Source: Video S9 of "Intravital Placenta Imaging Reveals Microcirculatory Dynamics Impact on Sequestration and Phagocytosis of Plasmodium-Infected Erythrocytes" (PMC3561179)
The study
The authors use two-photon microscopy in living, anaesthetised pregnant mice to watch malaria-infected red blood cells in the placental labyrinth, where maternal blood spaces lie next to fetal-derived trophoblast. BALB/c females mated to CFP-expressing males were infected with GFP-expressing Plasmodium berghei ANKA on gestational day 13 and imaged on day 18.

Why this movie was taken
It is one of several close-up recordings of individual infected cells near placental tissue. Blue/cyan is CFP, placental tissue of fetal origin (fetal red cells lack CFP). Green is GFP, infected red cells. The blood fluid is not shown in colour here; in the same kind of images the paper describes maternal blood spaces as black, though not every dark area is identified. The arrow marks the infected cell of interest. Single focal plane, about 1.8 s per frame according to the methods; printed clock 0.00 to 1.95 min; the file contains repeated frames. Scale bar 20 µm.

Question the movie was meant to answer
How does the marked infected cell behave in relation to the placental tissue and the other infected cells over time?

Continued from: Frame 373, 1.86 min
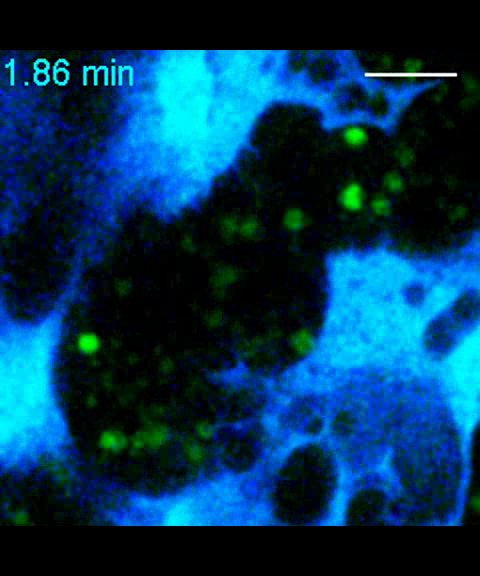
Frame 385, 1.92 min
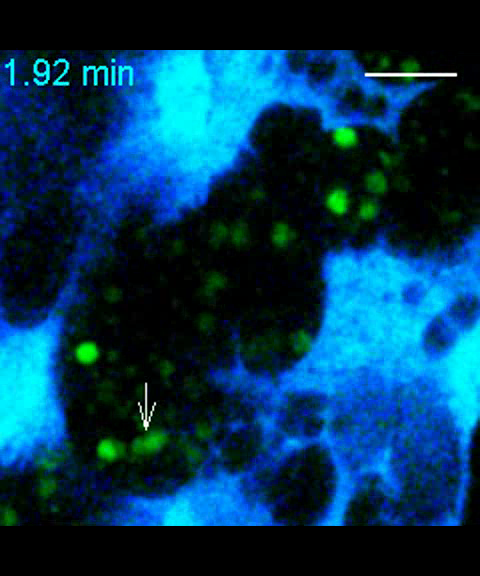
Maternal blood keeps moving infected cells toward the outlet gap, and the marked cell now creeps along rather than being held. The returning arrow points to its dim GFP signal, supporting the earlier view that the bright neighbour ahead is a different cell. Over 3.6 s the marked cell shifts roughly 1–1.5 µm, mostly in the first half. The bright neighbour moves about 2 µm, as does the cell along the opposite trophoblast wall, while upstream cells cover about 3–4 µm (up to 1.2 µm/s).

The drawn-out signal briefly resolves into two touching bodies, so it is probably the marked cell beside another infected cell, not a parasite breaking up. Whether they bind each other is unknown.

The faint spur-side cell and the recess cell hardly move. Slow drift along the edge of sheltered blood explains the marked cell best; slipping on a loose tether remains possible. Without a CFP rim, engulfment still gains no support. Beyond the gap, an infected cell advances nearly 3 µm, supporting that exit route.

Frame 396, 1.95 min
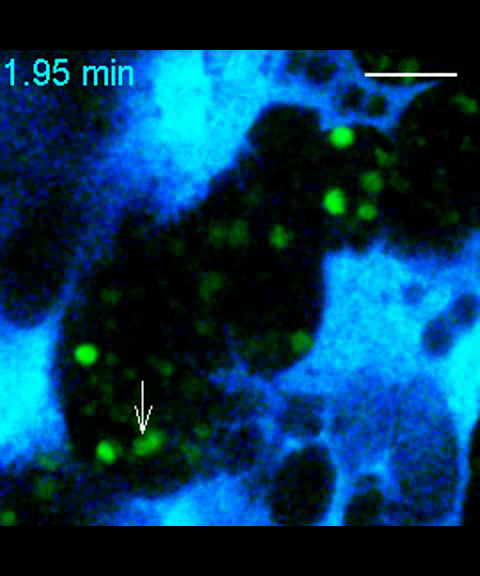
Maternal blood slows again in the last 1.8 s, so the marked infected cell's near-stillness says little about adhesion here. Upstream infected cells advance only about 0.6–1 µm (0.3–0.6 µm/s, down from about 1 µm/s), the bright neighbour ahead about 0.8 µm, and the cell along the opposite trophoblast wall less than 0.5 µm. The marked cell shifts about 0.4 µm, close to tissue drift, and the recess cell stays fixed. The two touching bodies now form one short, elongated signal, so whether a second cell lies there remains unsettled.

Over the whole movie, blood carried this infected cell in quickly, then it lingered near trophoblast for about 100 s, often lagging while neighbours passed and later creeping with the stream. Another infected cell braked and stayed on its spur side, so sheltered flow is the simplest explanation, with a loose tether still possible. CFP lay around it only for about the first half-minute of its stay, and the bulge supplying that CFP was already fading before the cell arrived, so uptake is not shown. GFP persists to the end, with no clear sign of parasite destruction.

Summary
In the mouse placental labyrinth, maternal blood flows past fetal trophoblast, so an infected red cell's speed depends on current, shelter and contact. Between 0.00 and 0.27 min, blood carried the marked cell about 40 µm to a CFP-positive bulge, where it slowed. At about 0.51 min CFP surrounded its GFP, but the bulge had been fading since the start, before the cell arrived, and was almost gone by about 0.84 min. The optical section was probably leaving it.

From 0.51 to 1.11 min the cell drifted mostly with the surrounding tissue while others passed. At 1.05–1.2 min a second infected cell drifted in beside the spur, braked from about 1.4 µm/s and stayed about 10 µm from it. From 0.99 to 1.38 min the marked cell shifted about 4 µm, whereas the bright upstream cell travelled about 26 µm. Blood slowed from about 1.2 min and nearly stalled at 1.44 min, then sped up again from about 1.7 min. The marked cell crept toward an apparent outlet between trophoblast masses; its GFP dimmed from about 1.65 min and was elongated after 1.86 min, making its identity less certain. GFP persisted, without clear parasite destruction.

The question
The movie answers partly. Blood brings the marked cell to the trophoblast, and the cell then remains nearby for about 100 s, moving more slowly than many neighbours. The clearest evidence is 0.78–1.11 min, when it is nearly fixed relative to tissue while the bright infected cell upstream passes at about 1.3–3 µm/s. The 1.26–1.95 min frames show slow creep, so firm, permanent adhesion is unlikely.

Sheltered flow is the simpler reading, because a second cell braked on the same side while upstream blood still ran at about 1.5 µm/s. A loose tether remains possible; the near-stall around 1.44 min cannot separate them. CFP overlap at 0.27–0.78 min does not show uptake: it fades with the bulge. In this study's own recording of engulfment, a CFP-positive cell reaches the infected cell over about 3 min and its CFP stays there for minutes more. Stable engulfment is not shown here.

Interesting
First, infected cells slow and speed up together between about 1.2 and 1.86 min. Maternal flow may fluctuate through vessel tone, downstream plugging, breathing or anaesthesia. I am fairly sure of the shared change, not its cause. Fluorescent plasma tracer with simultaneous breathing and blood-pressure recordings would test it.

Second, infected cells in the rounded recess beside the trophoblast spur stay more fixed than the marked cell, with one there from about 0.75 to 1.95 min. The recess may be a flow-sheltered niche favouring later adhesion. Retention is fairly convincing, the mechanism is not. Inert red-cell-sized beads should also linger if shelter suffices; blocking adhesion receptors should release cells if binding matters.

Third, the enclosed dark cavities within the CFP tissue near the marked cell show no clear GFP-positive cells in these frames. They could be fetal capillaries, sealed from maternal blood, or poorly perfused maternal spaces. I am unsure which. Maternal plasma dye with a fetal endothelial label, in fast z-stacks, would distinguish them.

